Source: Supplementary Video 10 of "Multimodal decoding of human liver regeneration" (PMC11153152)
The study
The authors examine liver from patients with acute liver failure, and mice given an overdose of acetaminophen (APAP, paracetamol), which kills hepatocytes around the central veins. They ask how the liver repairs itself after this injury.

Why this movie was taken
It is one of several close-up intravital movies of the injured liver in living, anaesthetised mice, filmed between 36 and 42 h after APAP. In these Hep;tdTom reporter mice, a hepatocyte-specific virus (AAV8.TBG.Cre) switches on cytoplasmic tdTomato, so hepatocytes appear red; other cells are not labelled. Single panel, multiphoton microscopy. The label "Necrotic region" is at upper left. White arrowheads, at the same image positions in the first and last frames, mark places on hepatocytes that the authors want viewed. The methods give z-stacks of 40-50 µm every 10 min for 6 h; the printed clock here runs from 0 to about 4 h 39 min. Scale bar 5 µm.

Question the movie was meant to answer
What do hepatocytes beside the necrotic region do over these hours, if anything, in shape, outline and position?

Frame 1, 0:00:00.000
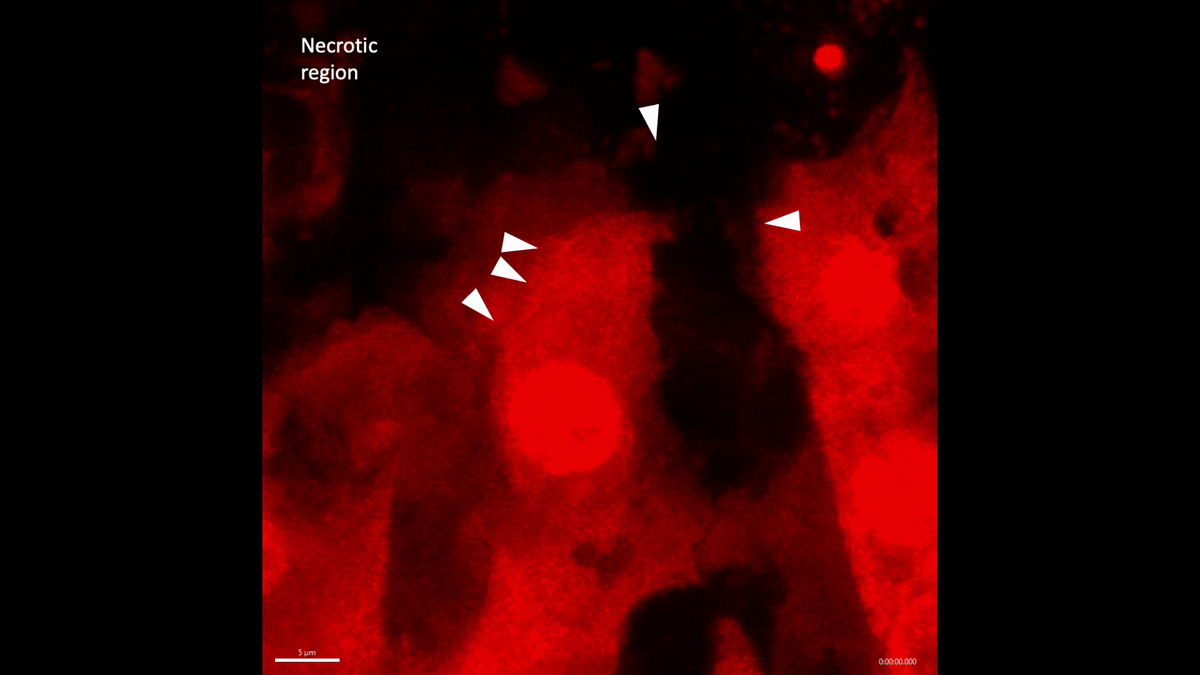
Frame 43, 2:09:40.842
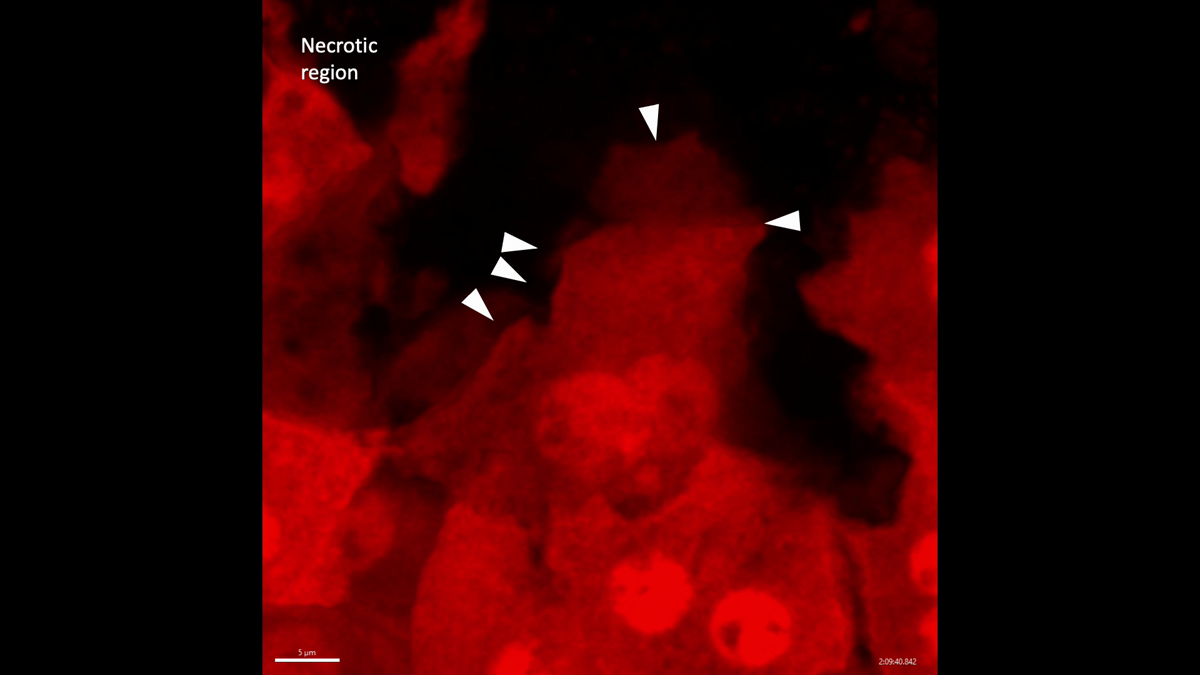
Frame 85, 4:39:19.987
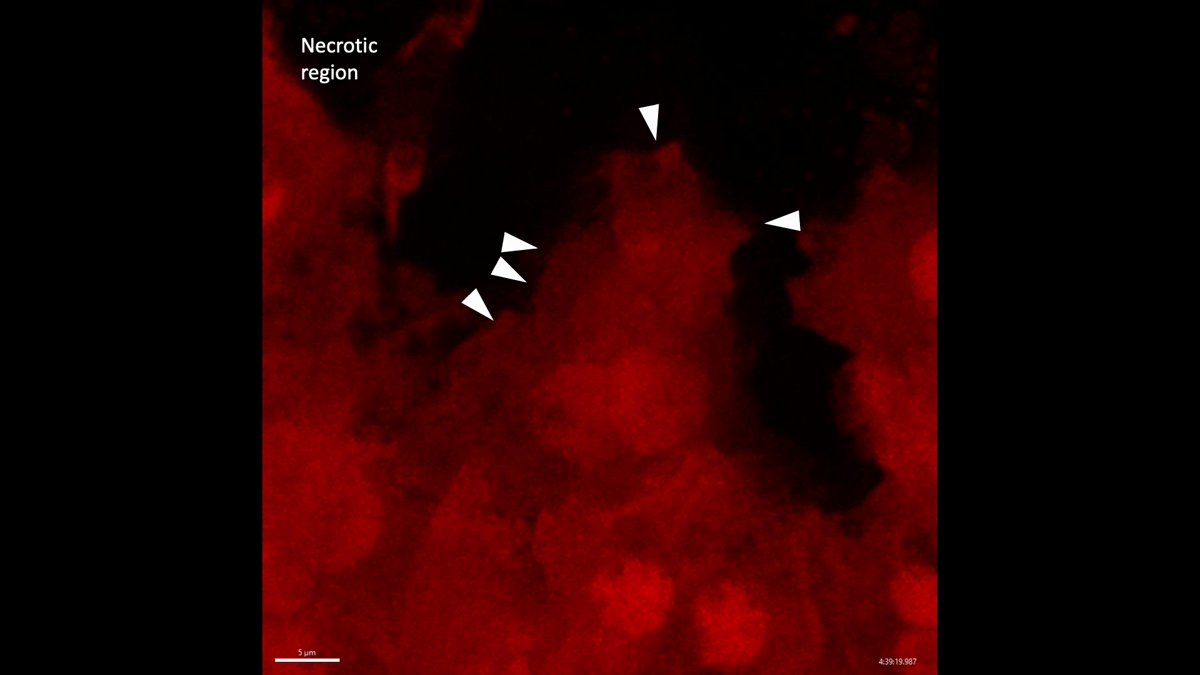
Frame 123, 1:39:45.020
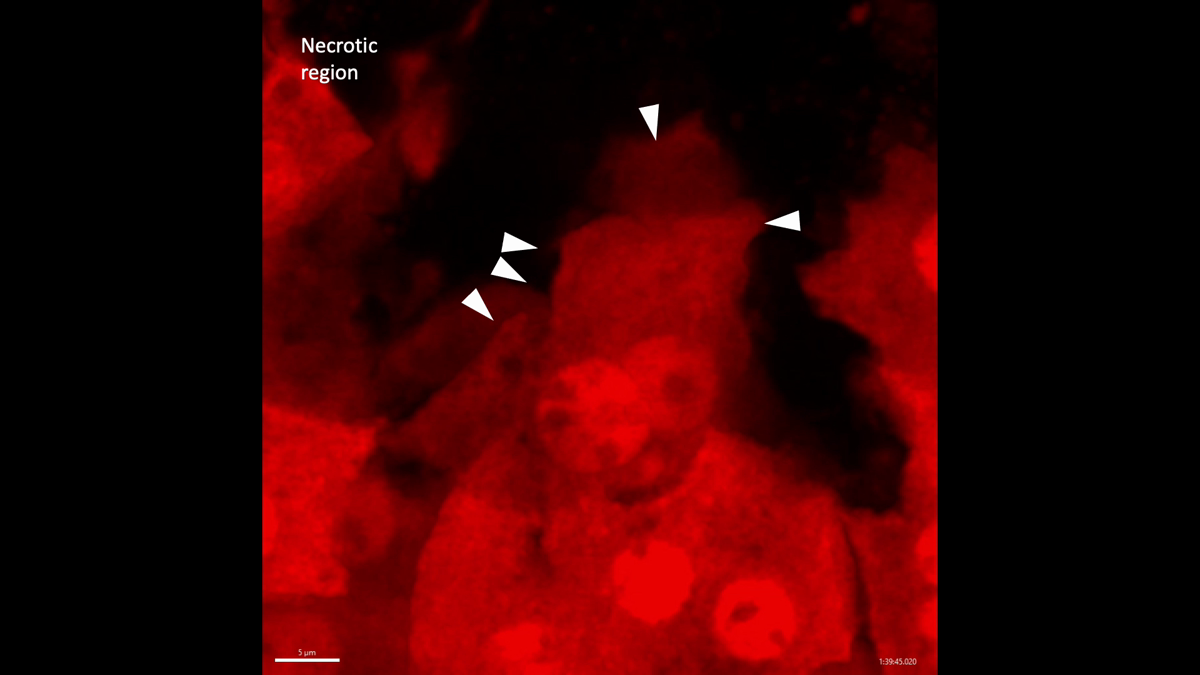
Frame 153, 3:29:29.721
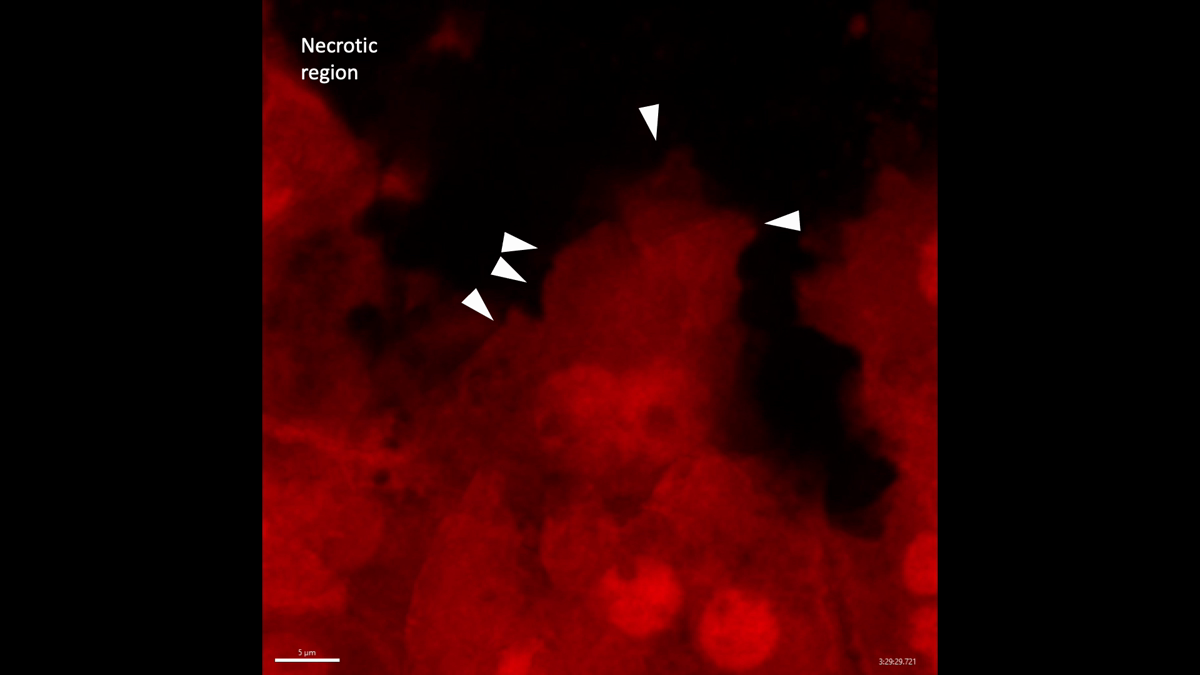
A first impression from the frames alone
A straight hepatocyte flank becomes scalloped, and a cleft opens beside its neighbour, without the cell body advancing. Seen: the flank is nearly straight at 2:10 and scalloped with a small cleft by 2:40-2:50, and it stays so past 3:30. The earlier notes record the same change at the same clock time at a second depth (Supplementary Video 11). Inference: a local loss of lateral contact plus cortical ruffling may precede any cell migration, so the first repair step could be loosening from a neighbour rather than crawling. Adhesion and actin are not labelled.

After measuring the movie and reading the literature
Liver cell edge roughens slightly; gap not new
In one filmed liver cell the side facing dead tissue becomes slightly wavier, at a spot the authors' own arrowheads mark, but the notch beside its neighbour was already there, so the movie does not show the cells letting go of each other before they move.

The tests this claim most needs could not be run: no raw z-stack, no membrane, actin or adhesion label, and one flank in one recording. What follows is what the pixels allow.

A hepatocyte at the rim of dead tissue can show that it is motile by ruffling its free edge. The first reader saw more: a straight flank turning scalloped between 2:10 and 2:50 while a cleft opens beside the neighbour, read as loosening before crawling.

Fine roughening is there, in 1 of 1 flank. High-passed waviness rises from about 0.055 µm RMS up to 2:10 to 0.079 at 2:40 and 0.120 at 2:50, above a noise control; an artificial 0.2 µm ripple reads 0.126. Three results weaken it. Deviation from a straight line is unchanged by 2:50 (0.116 to 0.118). At a lower threshold the 2:10 edge is already as rough (0.149 against 0.129). The opposite flank also roughens, 0.076 to 0.112. So it is sub-micrometre and not confined to this flank. Edges in the same image rows show no common motion: some pairs correlate positively, others negatively.

The cleft did not first open in this window. The notch is visible at 1:20-1:30. In Video 10 a dim overlying cell covers it, and that signal falls from 0.42 to 0.09 of cytoplasm between 2:00 and 2:20. Video 10's notch does not deepen consistently from 2:10 to 2:50; Video 11's goes from 0.2-0.3 to 0.5-0.8 µm, which a drifting plane could also give.

The second witness is not independent: Video 11 carries the same clock and its outline lies within about a pixel of Video 10's. Independent repeats are 0 in 5 movies; four were judged by eye. Flank and nuclei drift left together, to within about 0.3 µm.

The authors' arrowheads point at this flank and tip, and their caption names membrane ruffling and lamellipodia; Extended Data Fig. 8h shows such cells. They report ZO-1 unchanged and conclude the sheet stays connected, and tell a referee that E-cadherin is absent from zone 3 hepatocytes. Average ZO-1 cannot exclude one local loosening, but a cytoplasmic dye cannot show it.

Verdict: most likely ordinary ruffling, already in the paper (about 0.60), with a change of optical plane as the main rival (about 0.30). Loosening first is not supported (about 0.05). Membrane-labelled z-stacks at several rim cells would decide it.

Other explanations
1) Change of optical plane, tissue tilt or blur makes both scalloping and cleft: about 0.30. For: the first 80 min are a different section; correlation of the nuclear region with 2:10 falls to 0.95 at 2:50 and 0.83 at 4:39 and nuclear areas shrink, though bleaching also does this; the opposite flank roughens too. Against: whole-field correlation stays 0.96-0.98 from 2:00 to 2:50. Video 11 cannot decide.
2) True loosening of lateral contact before crawling: about 0.05. For: re-deepening of about 0.3 µm in Video 11. Against: notch predates the window; Video 10 shows no consistent deepening; ZO-1 reported maintained. Adhesion untested here.
3) Bleaching or noise alone: about 0.02. Disfavoured at half-maximum from 2:40; the control uses one baseline frame and additive noise.
4) Line-scan or breathing jitter: about 0.03. For: in the same rows the flank and the right-hand cell's edge correlate 0.70, 0.22, 0.60 and 0.60 at 2:40, 2:50, 3:00 and 3:20. Against: flank and opposite flank of the same cell give -0.26, 0.47, -0.63 and -0.43 at those times, where jitter would give positive values.

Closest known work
Nearest: PMC11153152 (source, opened): same cells; ruffling and lamellipodia reported, collective movement with ZO-1 retained. What is left beyond it is only the notch's small change, which is not established. PMC4776176 (opened in part): endothelial leader cells in culture with ruffling lamellipodia and discontinuous adherens junctions to followers; differs in cell type, labelled junctions, and does not show loosening before migration in the passages read. PMC10378165 (opened in part): repair of necrotic liver lesions after ConA; no live edge dynamics in the passages read. Search results only, not opened: PMC11495758 (FAK inhibition delays repair after APAP); PMC6110746 (follower mechanics precede leader traits in epithelial monolayers).

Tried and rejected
First hand-placed edge lines were contaminated by threshold jumps at notch and shoulder; replaced by row-wise edges. Notch depth in Video 10 depends on threshold because of the veil and some tip positions hit the search limit; Video 11 was clearer, though its 1:20-1:40 depths also depend on level. I used 0.078 µm per px for Video 11 too; its own bar (58 px) gives 0.086, so its depths are about 10% low, and the fitted scale of 1.18 does not match the bar ratio of 1.10. Video 11 as a second depth failed. First noise control crashed, rerun. Edge width rises to 0.8-1.5 µm after 3:30, so late roughness is weaker evidence; it was already 0.99 µm at 2:10. Roughness was not measured in Videos 8 and 12-14.

